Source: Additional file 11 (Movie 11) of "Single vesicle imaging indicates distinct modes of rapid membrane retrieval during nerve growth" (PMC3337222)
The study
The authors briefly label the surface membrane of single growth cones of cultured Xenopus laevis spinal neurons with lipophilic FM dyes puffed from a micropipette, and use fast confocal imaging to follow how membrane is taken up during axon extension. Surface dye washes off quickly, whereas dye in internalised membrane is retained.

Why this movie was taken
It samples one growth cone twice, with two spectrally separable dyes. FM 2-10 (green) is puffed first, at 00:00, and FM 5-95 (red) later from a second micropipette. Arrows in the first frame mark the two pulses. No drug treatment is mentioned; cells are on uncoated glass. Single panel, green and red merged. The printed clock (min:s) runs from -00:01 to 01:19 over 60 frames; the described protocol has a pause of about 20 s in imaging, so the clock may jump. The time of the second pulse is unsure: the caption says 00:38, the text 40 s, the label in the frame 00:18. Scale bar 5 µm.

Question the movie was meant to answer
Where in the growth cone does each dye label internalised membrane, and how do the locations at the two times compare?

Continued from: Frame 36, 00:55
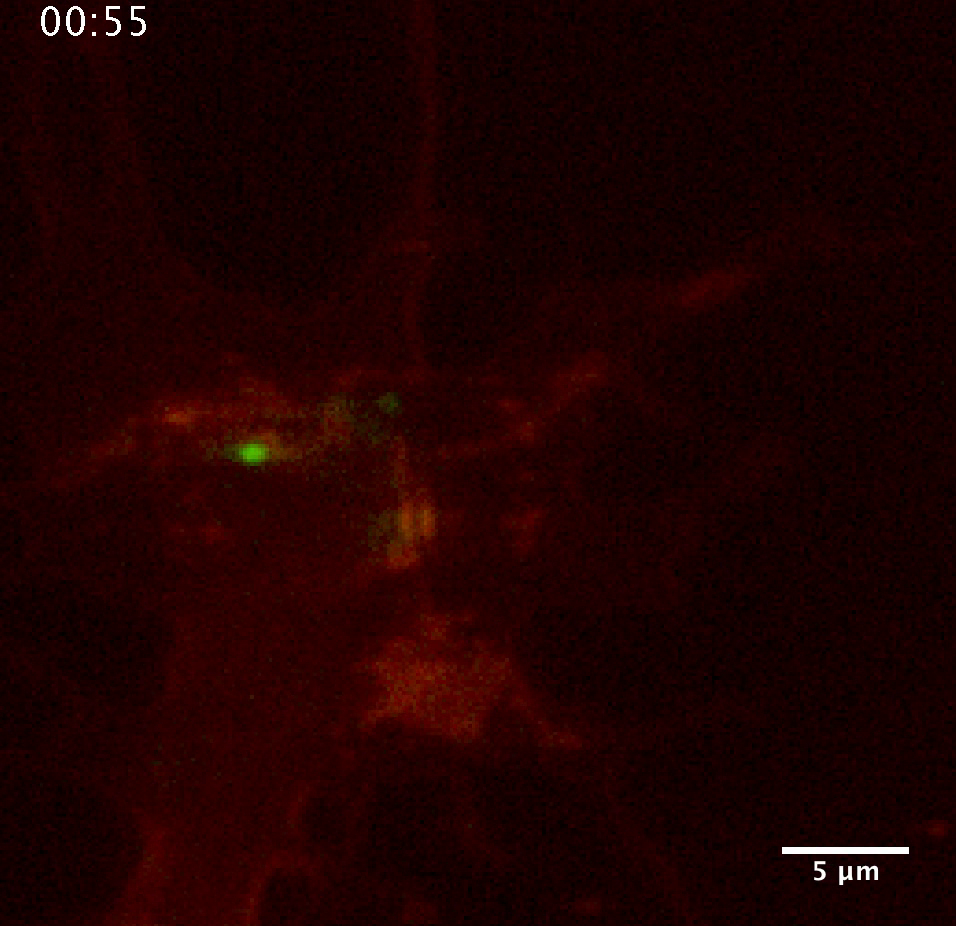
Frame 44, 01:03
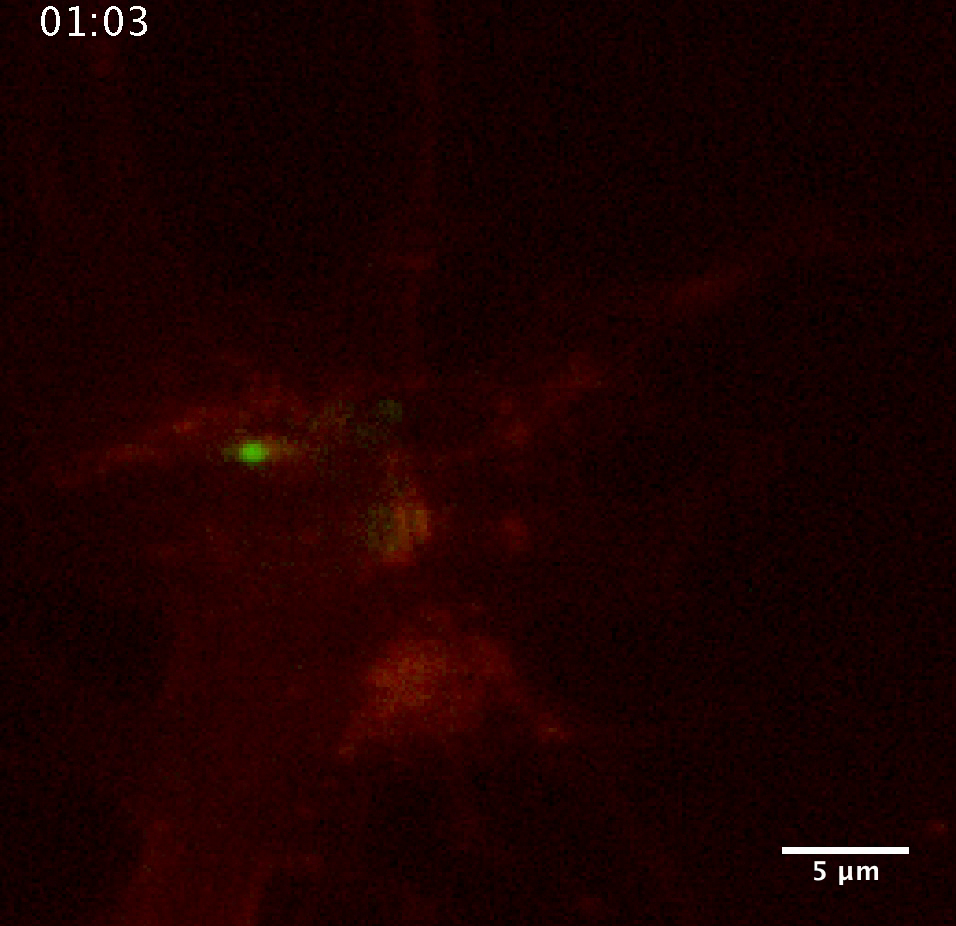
The growth cone is still slowly losing FM 5-95 from its surface, while three stores stand out more clearly from it. Axon and filopodia dim further, while the patch at the base of the lateral process keeps a soft core about 3 µm across and most of its signal. Its margin changes between seconds, and its axonward corner reaches about 1 µm farther from around 01:00. This fits thin, mobile folded membrane; the core could hold protected folds or unresolved endosomes.

The central streak dims, losing FM 5-95 more than FM 2-10. Some of its second-pulse membrane is therefore probably still draining, although FM 5-95 bleaching could contribute. What remains stays on the same flank, making it a better candidate for second-pulse uptake.

The third store is the band core, where an FM 5-95 focus roughly 2 µm long now lies against the compact FM 2-10 body, its centre within about 1 µm of it. Dye from the two pulses is thus held side by side at the lamellar edge, in adjoining folds or endosomes. The body's own core still lacks clear FM 5-95, and it stays put and bright, again as expected of sealed membrane.

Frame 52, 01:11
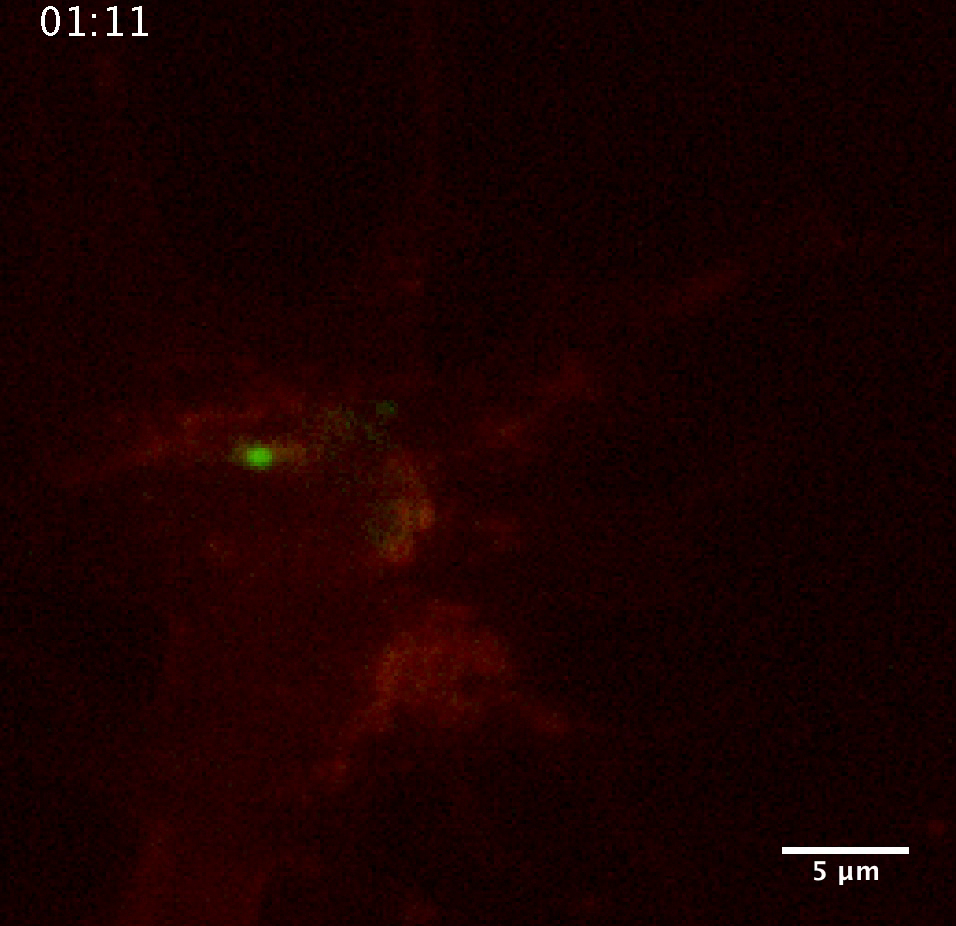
The growth cone is still reshaping FM 5-95-labelled membrane at the base of the lateral process. The soft core loses its prominence, leaving an uneven arch with a thin axonward arm that lengthens by 1–2 µm, mostly after 01:06, and the patch loses about a fifth of its signal. Sealed endosomes should have persisted as compact spots, so this weakens my suggestion that the core held protected membrane. A thin ruffle or lamellar fold, unfolding and draining dye, fits better, though focus may contribute.

The central streak keeps its place. FM 5-95 narrows to a curved edge with a small bright focus on the flank away from the compact FM 2-10 body, while FM 2-10 remains on the near side. This could be second-pulse endosomes or a persistent fold; sealing is unproven.

The compact body stays bright and creeps about 0.1–0.2 µm inward, toward the streak, over 8 s, and the FM 5-95 focus against it keeps nearly all its signal. The rest of the band drifts the same way while the axon does not, so the two dyes' stores are probably embedded in the same slowly moving lamella rather than being transported singly.

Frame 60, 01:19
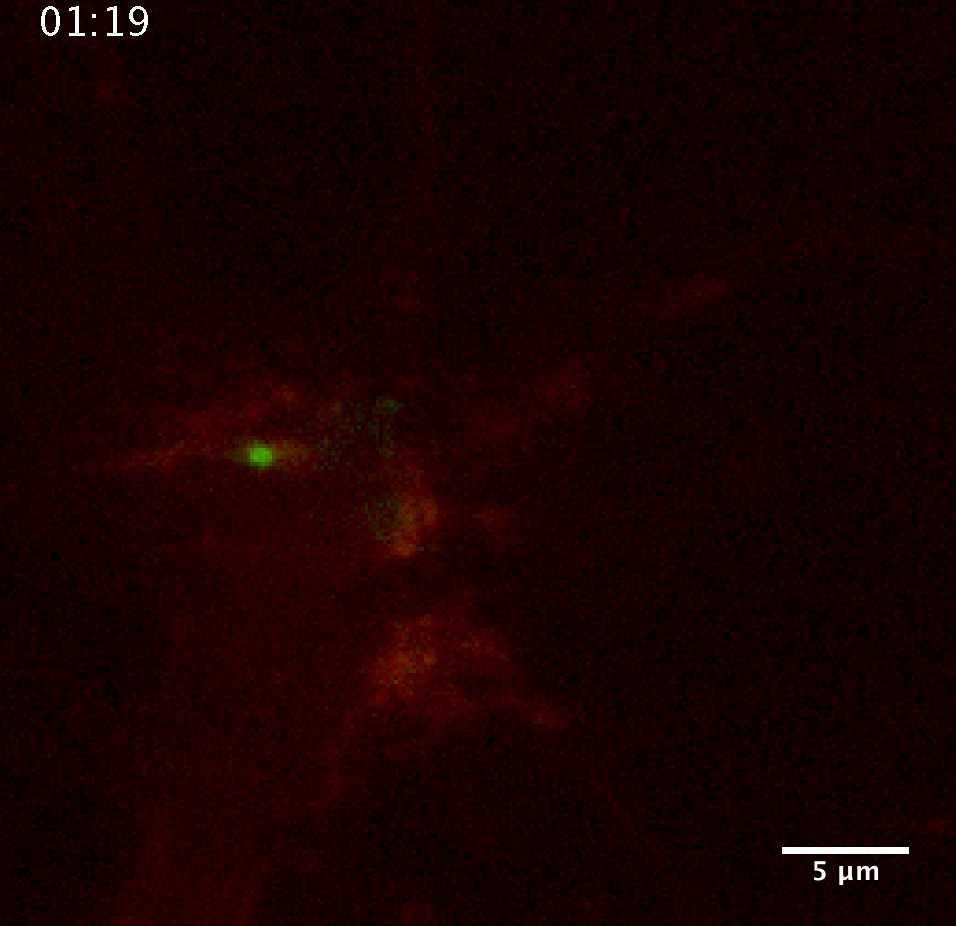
The growth cone's FM 5-95 is settling into three regions as thinner labelled membrane drains. In the patch at the base of the lateral process, the arch and axonward arm fade while a mottled focus about 2 µm wide stands out on the axon side from about 01:15. This partly revives the possibility of protected membrane there, but the patch as a whole loses another sixth of its signal, so gathering folds remain as likely.

The central streak loses little, keeping FM 5-95 on its far flank and FM 2-10 on its near side. The band core beside the compact FM 2-10 body does not fade measurably over these 8 s, making it the steadiest second-pulse store. The body itself continues its slow inward creep, about 0.5 µm in the last 30 s, far below motor-transport speeds.

By the end, the strongest FM 2-10 store lies at the lamellar edge, about 6 µm from the central streak and 10 µm from the patch, but FM 5-95 is also held within about 1 µm of it. Retention sites therefore differ only in part between pulses: some second-pulse sites are new, while others adjoin first-pulse stores. Second-pulse internalisation is less secure throughout.

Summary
This growth cone exchanges surface membrane with its interior while its margin ruffles and moves. FM 2-10 filled the plasma membrane of axon, lamella and filopodia at 00:00–00:01, then mostly washed off by about 00:14. One body, about 1 µm across at the lamellar edge, rounded up at 00:04, tightened by 00:09 and stayed bright. It was carried about 3 µm toward the axon by 00:42 while the nearby margin hardly moved, then only crept, about 0.5 µm inward over the last 30 s. When FM 5-95 labelled the surface (seen at 00:39), this body took up no clear second dye, as expected of sealed membrane, probably a macropinosome; scission itself was not resolved. The former distal ridge kept only faint FM 2-10. As FM 5-95 washed off, labelled membrane reorganised from 00:43, probably as ruffles or folds. By 01:19 FM 5-95 remained in three places: beside the central FM 2-10 patch, at the base of a lateral process, and in a band whose core lies against the compact body. No net axon extension was evident over these 80 s.

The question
Partly answered. FM 2-10 was retained mainly in one compact body at the lamellar edge, with weaker stores near the former distal ridge and in the central patch (00:17, 00:42). FM 5-95 persisted in the central streak and at the base of the lateral process, about 6 and 10 µm from that body, and also within about 1 µm of it (01:03–01:19). So the second dye marks some new sites within about 40 s, but two of its three stores adjoin first-pulse stores: uptake sites overlap in part rather than simply moving. At no site do the dyes clearly share one compartment. The FM 2-10 body is convincing as internalised membrane. The FM 5-95 sites are not: the lateral patch more than doubled in signal after 00:47 without new dye, then fell by over a third from about 00:59, as folding surface would, while the streak and the band core near the body held dye better. This is one growth cone, with an imaging gap before the second pulse. The clock puts that gap after 00:17, but the cell's abrupt change puts it more probably at 00:15–00:16.

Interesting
1. Filopodia beaded briefly after each dye arrived (00:01, 00:39–00:40), then tapered again. Puff flow or dye insertion may lower membrane tension and even provoke uptake. I am fairly sure of the shape change, not its cause; other growth cones in this study stay mostly smooth after one FM 5-95 puff, so dye alone is unlikely to suffice. Dye-free puffs on cells with a genetically encoded membrane marker, plus tether-pulling, would test this.

2. The compact FM 2-10 body moved inward together with the former ridge, at about 0.2 µm/s around 00:09 and 0.08 µm/s by 00:14, then slowed to about 0.02 µm/s. Retrograde actin flow or local contraction may carry large endosomes until they meet denser cytoskeleton. Movement past a still margin is clear; the carrier is a guess. Imaging the body with actin and microtubule markers, adding fluid-phase dextran and low-dose nocodazole or blebbistatin, would separate these.

3. FM 5-95 and FM 2-10 occupied opposite flanks of the central streak and lay side by side at the compact body (00:47–01:19). Successive uptake may feed adjoining compartments, or folds may lie over older endosomes. The offset at the streak, about 0.6 µm at 01:03, is probably real, because FM 5-95 spilling into the other channel lands on its own spots, which argues against misregistration. Swapping dye order, single-dye controls and a membrane-impermeant quencher would help.

